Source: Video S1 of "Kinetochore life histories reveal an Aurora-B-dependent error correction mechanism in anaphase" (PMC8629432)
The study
The authors film kinetochores, the sites where chromosomes attach to spindle microtubules, in live human cells by lattice light-sheet microscopy. They track them by computer and ask how each kinetochore's behaviour relates to how its chromosome is segregated.

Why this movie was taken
It is the example cell used to introduce the imaging and tracking method. The cell is a non-transformed, near-diploid hTERT-RPE1 cell in mitosis, with one allele of NDC80 tagged with eGFP, so kinetochores appear as green spots. A diploid cell has 46 sister kinetochore pairs. Chromosome arms, microtubules and spindle poles are not labelled. No drug treatment is stated for this cell; whether it was a DMSO control is unsure. It is a single panel, a 3D view inside a box with a 5 µm grid. Each volume has 93 planes, 307 nm apart, taken every 4.7 s. The printed clock runs from 0 to 13 min 56 s over 179 time points.

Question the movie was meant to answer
How are the kinetochores arranged, and how do they move over time, in a cell going through mitosis?

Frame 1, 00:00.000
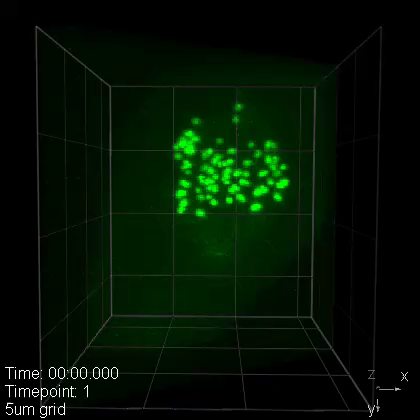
Each spot is a kinetochore, the protein assembly on a centromere that couples its chromosome to spindle microtubules. NDC80 belongs to the outer kinetochore and grips the microtubule lattice directly, so the eGFP tag marks the attachment sites themselves, while the arms, spindle fibres and poles carry no label. Normally, sister kinetochores attach to opposite poles and microtubule growth and shrinkage moves the pair to and fro. Cohesin holds the sisters together until all kinetochores are attached and the checkpoint lets separase cut it; the sisters then part toward the poles. Tracking asks how each kinetochore behaves along this route, and whether that relates to how its chromosome segregates.

The cell has not yet separated its sisters into two sets: the kinetochores occupy one broad population, roughly 9 µm across and 5–6 µm deep, with many spots too crowded to count as 92. (Lengths are read against the rear grid; the cell lies in front of it, so true lengths are probably a tenth to a third smaller.) A faint diffuse glow flanks both faces of the population and tapers away from it, probably unbound NDC80 in the two halves of a bipolar spindle. The spindle axis therefore probably runs along the population's short direction. Two kinetochores about 1 µm apart lie well out in one half-spindle, about 5.5 µm from the population's centre, a spacing and place that fit a sister pair whose chromosome has not yet congressed. A dense cluster sits at one side. This is probably late prometaphase, with most chromosomes already near the equator.

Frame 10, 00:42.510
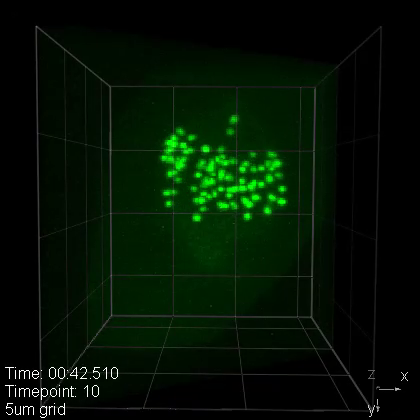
The kinetochores are still rearranging within an unseparated population, as expected if microtubules are pulling and pushing different chromosomes in different directions. The dense cluster at one edge loosens into more distinct kinetochores, and its band shifts about 1 µm outward over the 42 s, opening a gap from the main group. That is roughly 1–1.5 µm/min, within the range known for microtubule-driven chromosome movement. This is not anaphase: the band holds only a minority of the kinetochores, and the rest have not split. The band lies at the side of the population rather than toward either tapering half of the faint spindle glow, so it is probably chromosomes at the rim of the forming plate, not a set held near a pole.

The two outlying kinetochores travel about 1 µm together while staying about 1 µm apart, which strengthens the case for a tethered sister pair. The centre of the population shifts only about 0.3 µm the same way, so most of their move is probably an approach along the spindle toward the equator, though some neighbours move similarly and slight turning may add to it. The state still fits late prometaphase best.

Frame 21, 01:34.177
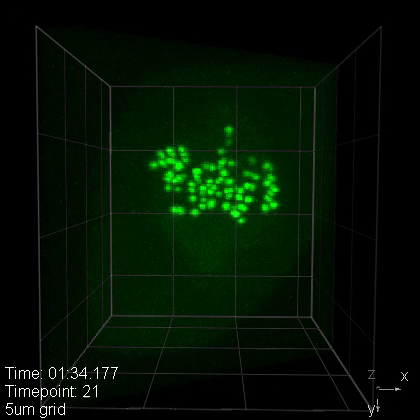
The kinetochores are still sorting themselves as one unseparated population, and it is becoming slightly more compact along the spindle axis. Excluding the outlying pair, its depth falls by about a tenth while its breadth stays near 10 µm: the end nearest the pair moves inward and the opposite edge hardly shifts. That could be early alignment, with microtubules drawing chromosomes toward a common plane, although rotation of a flattened population could look the same.

The outlying pair stays put until about 1:15, then moves roughly 0.8 µm toward the others by 1:34, near 2.5 µm/min. Both members travel together, as expected of tethered sisters. The population's centre moves only about 0.2 µm in that time and its far edge stays still, so this looks more like congression than before, but the edge cluster moves similarly, so a small turn may contribute.

A second, smaller band of kinetochores now stands apart opposite the edge cluster. Both bands lie at the sides of the population, whereas the faint half-spindles taper away from its faces. They are therefore more likely chromosomes at the rim of the forming plate than chromosomes near two poles.

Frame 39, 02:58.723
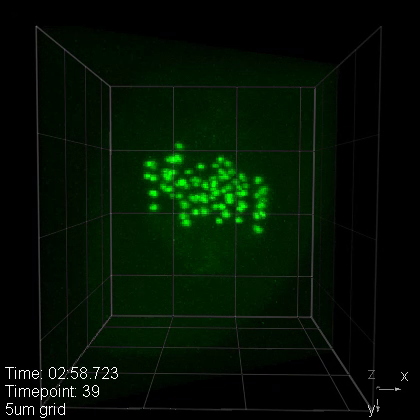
The last clear outlier has now joined the main population, the best evidence so far for congression. Its outermost kinetochore barely moves from 1:48 to 2:02, then travels about 1 µm by 2:16 and meets the others' border by 2:21–2:30. It moves inward along the spindle axis while the edge cluster beside it stays or shifts slightly outward, so turning of the whole spindle no longer explains its movement. Since the start it has come about 2.8 µm closer to the population's centre. That pause and burst suggest a change in how microtubules hold it. In other human cells, CENP-E carries kinetochores along spindle fibres, and bioriented pairs near a pole are pulled to the equator by shortening microtubules (PMC4282051); neither is visible here.

The edge cluster meanwhile loosens and its gap from the centre fills, as expected of chromosomes at the plate's rim that shift among their neighbours.

The population remains about 10 µm broad and 5–6 µm deep across its tilt, so the earlier compaction has not clearly continued. With the sisters still in one set, a bipolar spindle glow on both faces and no kinetochore left in a half-spindle, the cell is probably passing from late prometaphase into early metaphase, although the plate is still thick.

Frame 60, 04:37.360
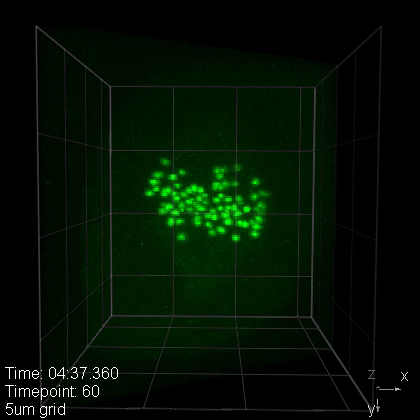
The kinetochores keep moving relative to their neighbours, but the population holds its overall shape. This suggests that microtubules are now keeping chromosomes near shared positions rather than bringing new ones in. Breadth stays about 10 µm and depth varies between roughly 5.5 and 6.5 µm without lasting narrowing, while the whole set drifts about 1 µm along its short direction. The faint spindle glow on both faces drifts with it, so the spindle itself is moving rather than the chromosomes sliding along it.

The kinetochores of the edge cluster draw together by about 3:31, leaving a gap from the centre, then spread out and blend with the others by about 4:04. The band opposite also loses its clear gap. Such brief groupings fit chromosomes jostling at the plate's rim; kinetochores passing in front of one another could contribute too.

No kinetochore remains far outside, and the sisters have not formed two sets. Early metaphase, with a still thick plate, now fits better than late prometaphase. In metaphase RPE1 cells, bioriented sisters are known to oscillate along the spindle axis with a period near 84 s (PMC12935310), but no individual pair can be followed securely enough here to show it.

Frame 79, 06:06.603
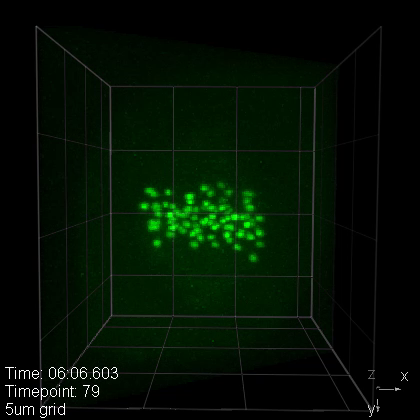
The kinetochores now behave as one aligned array held by a shared spindle, which supports metaphase. The band keeps its tilt until about 5:19, then levels by roughly 10° by 5:38: one end swings about 1 µm while the other hardly moves. Since neighbours move together and breadth stays near 10 µm, the spindle probably turned as a unit. In other cells, cortical dynein pulling on astral microtubules does this, but neither is labelled here. The array also drifts about 1.3 µm further along the spindle axis, and the faint spindle glow moves with it.

The array becomes about a tenth thinner even when measured across its tilt, so the lost tilt does not explain all of the narrowing. Tighter alignment is possible, though a slightly more edge-on view would look the same.

A kinetochore stands out at the band's margin at 5:38 and 5:52, and by 6:06 none remains clearly outside at that place. This fits an oscillating chromosome returning to the plate, although its identity is unsure. The sisters still form one set, so anaphase has not begun.

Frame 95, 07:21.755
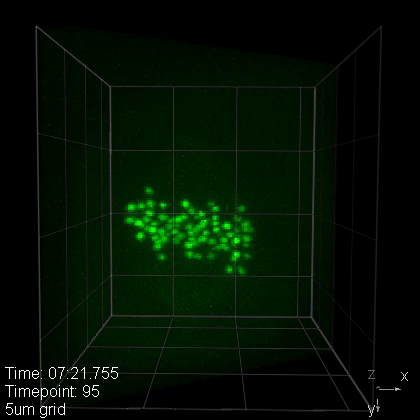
The kinetochores still act as one array carried by the spindle, as a metaphase plate would, but that array keeps turning. The tilt lost by 5:38 returns between 6:06 and 6:34 and largely persists, so the earlier levelling was a temporary swing rather than a lasting reorientation. At 6:20 the band is also briefly thinner, about 4 µm across its short direction, then widens by only about half a micrometre by 6:53 without splitting. A plate briefly seen more edge-on explains this at least as well as tightening and loosening attachments. The population also drifts about 1.2 µm overall, so the spindle or cell is still moving.

Against this shared motion, a few kinetochores emerge at opposite margins: one stays outside from 6:44, and two others lie outside by 7:21. The latter are about 1 µm apart but side by side along the plate, so they may belong to different chromosomes rather than one bioriented pair. Local excursions fit metaphase oscillation, but no return is seen for these yet. Anaphase has not begun.

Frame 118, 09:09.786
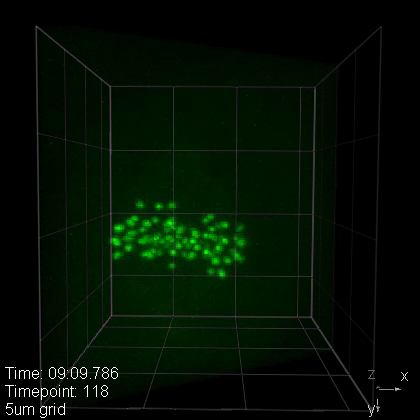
The cell is most probably in metaphase, with microtubules moving single kinetochores in and out of an array that keeps its form while the whole spindle drifts. The excursions left open last time now appear to reverse: the two kinetochores at one end of the lower margin lie against the band by 7:40, and the one on the opposite side joins its neighbours by 7:59. Return is what bioriented chromosomes do when they oscillate, though identities between frames are not certain.

New excursions follow. One kinetochore stands outside from 8:32, and by 9:09 three lie in a row about 1 µm beyond the band. Most others stay put relative to the array, and only a few project from the opposite face, so this is not anaphase.

The array shifts about 1.4 µm in all, now mostly along the plate rather than along the spindle axis. It also levels by about 4° between 8:41 and 9:09, so the spindle is probably still rocking. The main band is then about 4 µm thick, and the faint half-spindles still taper away from its two faces, as expected of a metaphase plate seen nearly edge-on.

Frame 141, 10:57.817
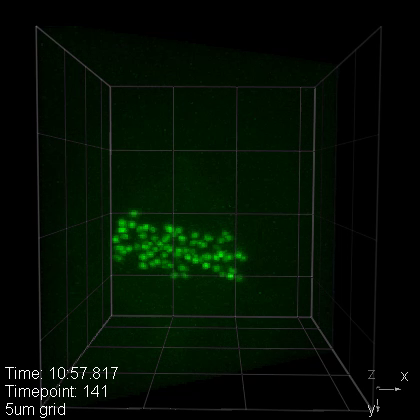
The cell remains in metaphase: microtubules keep shifting individual kinetochores at the plate's faces while the array as a whole drifts less than 1 µm. Of the three that stood in a row beyond one face at 9:09, only one is still clearly outside by 9:28. One or two stand out near the same place until 10:01, another appears toward the end of the plate at 10:20, and none is clearly detached from that face by 10:39. This turnover fits bioriented chromosomes oscillating, their microtubules alternately growing and shrinking, although identities are not secure from frame to frame.

The array tilts slightly by 9:37, partly levels at about 10:01, and is tilted again by 10:48 to 10:57, so the spindle is probably still rocking. Measured across the tilt, it is now about 4 µm thick with few stragglers, some 15% thinner than at 7:30, when the tilt was similar. Alignment has therefore probably tightened, as RPE1 plates are known to do in the last minutes before anaphase, when chromosomes swing closer to the plate's middle (PMC12935310); a more edge-on view could add to it. The sisters still form one set, with no central gap, so anaphase has not begun.

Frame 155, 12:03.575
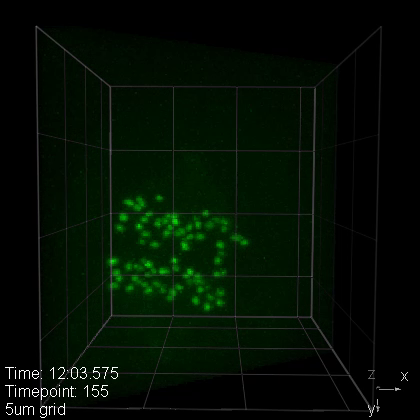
The cell has entered anaphase: the sister kinetochores have parted into two sets and are being drawn toward opposite poles. The array is only slightly thicker at 11:07; small groups at diagonally opposite corners lead at about 11:12–11:21, the rest loosen by 11:30, and the array opens along its middle by 11:40, with a clear central gap by 11:54. Many kinetochores leave within tens of seconds, as expected when the checkpoint is satisfied and separase cuts cohesin, neither of which is visible. By 12:03 the set centres are about 4.5 µm apart. They have separated steadily since 11:26, so each set is moving at roughly 1.5 µm/min, probably through shortening kinetochore fibres plus some spindle elongation.

The split runs across the band's short direction, which confirms that this was a metaphase plate with the spindle axis along that direction. Both sets stay about as broad as the plate and share its tilt.

Not all sisters part together. Near one end of the plate, a bright clump of kinetochores stays at the equator until about 11:49, while its neighbours move away on both sides, and only then draws out along the spindle axis. By 12:03 it forms most of a short column between the sets. Its cohesion or tangled arms may have held longer, or its attachments may pull less effectively; whether its members will lag or catch up is not yet clear.

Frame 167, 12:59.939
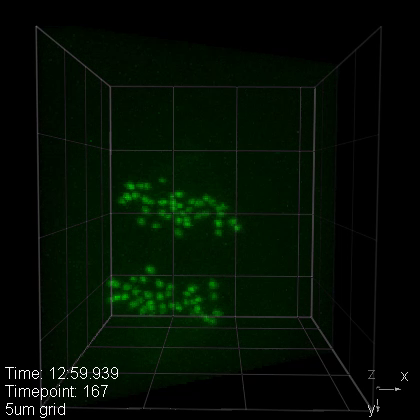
The cell is carrying its two sister sets steadily toward opposite poles. The distance between set centres grows from about 4.4 to 7.1 µm in 56 s, so each set moves at roughly 1.4–1.5 µm/min, much as at first separation. Shortening kinetochore fibres and spindle elongation could both contribute, but without labelled poles they cannot be told apart.

The column of kinetochores between the sets still bridges them at 12:12, then breaks by 12:22, with members going to each side. By 12:31 the gap is clear along its whole length and stays empty. These were therefore probably late-parting sisters, and none of them remains near the equator.

Kinetochores do not all travel in step, however. One hardly moves from 12:17 to 12:41 while its set goes on, so it falls from about 1.4 to 2.2 µm behind the set's midline; it then moves poleward again and holds that distance to 12:59. In the opposite set, a kinetochore at the trailing edge also advances little after about 12:45, though it is still close to its neighbours. Slower poleward pulling, or merotelic attachment to both poles, could cause delays like these, but neither is shown.

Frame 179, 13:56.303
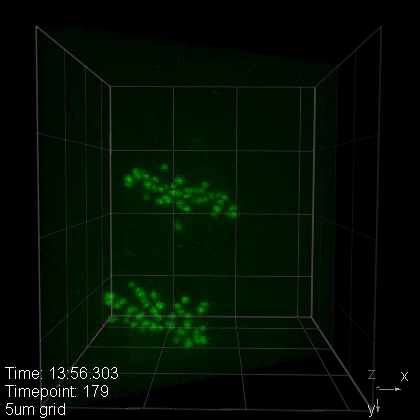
The cell is still pulling its sister sets apart, but one kinetochore is not keeping pace. The distance between set centres grows from about 7.1 to 9.8 µm, so each set averages roughly 1.4 µm/min, with no clear slowing. The set with the laggard also draws into a thinner band, as kinetochores converging at similar distances from a pole would.

The kinetochore that trailed the opposite set at 12:59 reaches its neighbours by 13:09–13:18, so its delay was brief. It catches up in a burst, at about 3.5 µm/min, more than twice its set's speed, as if something holding it back had let go. A different one, already at the trailing edge of its own set, drops steadily further back: it slows, then almost stops after about 13:18 while that set moves on. It stands alone by 13:28 and ends about 1.5 µm behind its nearest neighbours, though still on its own side of the equator.

Merotelic attachment, with microtubules from both poles pulling against each other, is the likeliest cause, though weak poleward pulling is possible. In human cells such laggards can be corrected during anaphase with the help of Aurora B (PMC8668953), which is not shown here. The movie ends before this one's fate is known.

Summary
Kinetochores couple chromosomes to microtubules, whose growth and shrinkage, with motors, move them. NDC80-eGFP marks these attachment sites; the spindle is unlabelled, but a faint diffuse glow tapering from both faces of the population shows its two halves. Lengths are read against the rear grid and are probably a tenth to a third too long. At 00:00 the kinetochores formed one broad population across the spindle, with a pair well out in one half-spindle, probably in late prometaphase. This last clear outlier joined by 02:30, consistent with congression. The plate then drifted and rocked together with its spindle. Single kinetochores repeatedly left and apparently rejoined its faces, as oscillating bioriented chromosomes would. It also thinned gradually, to about 4 µm by 10:57. It loosened from about 11:10 and showed a clear central gap by 11:54, so sister cohesion had been lost, normally through separase after checkpoint satisfaction. Each set then moved poleward at a steady 1.4–1.5 µm/min, reaching about 9.8 µm apart by 13:56. The late-parting kinetochores and one straggler rejoined their sets, but another fell progressively behind from about 12:50 and remained there at the end.

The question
The movie answers the question partly. It shows the population clearly: one group with an outlying pair (00:00), outliers incorporated (02:58), a tilted plate (07:21, 10:57), and two opposed sister sets with one straggler (13:56). The faint spindle halves and the later split agree that the plate lay across the spindle axis throughout. The last congression ends at about 02:30; the exact start of metaphase remains unsure. Collective drift and rocking, gradual thinning of the plate, poleward separation and the late straggler are also clear. Individual behaviour is less so: crowding and overlap prevent secure counting, sister pairing and following by eye. Oscillation is therefore supported by excursions and apparent returns, but not demonstrated. Computer tracks would be needed to measure it.

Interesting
1. Two stragglers meet different fates. One stalls from 12:17 to 12:41, then catches up from 12:59 at about 3.5 µm/min, more than twice its set's speed. The other, in the opposite set, falls behind from about 12:50 and almost stops after 13:18. Release or persistence of a merotelic attachment could explain both; weak poleward pulling is an alternative. The delays are clear, their cause a guess. Test: trace both and their sisters back into metaphase, label microtubules, and film until their fate is known.

2. A clump of kinetochores near one plate end stays at the equator until about 11:49, roughly 30–40 s after the first groups part, then draws out into a column that breaks by 12:22. Cohesion may persist longer there, arms may stay tangled, or attachments may pull poorly. The delay is fairly sure; its cause is uncertain. Test: a separase sensor, labelled arms, and many cells.

3. The plate drifts about 7 µm before anaphase, largely along its eventual separation axis, yet its sets end about 4.4 and 5.4 µm from its 10:57 position. The faint spindle glow drifts with the plate, and the cell's margin appears to shift the same way, so at least part is probably movement of the whole cell rather than of chromosomes along the spindle. Confidence is moderate. Test: label the cortex and poles, then perturb dynein.

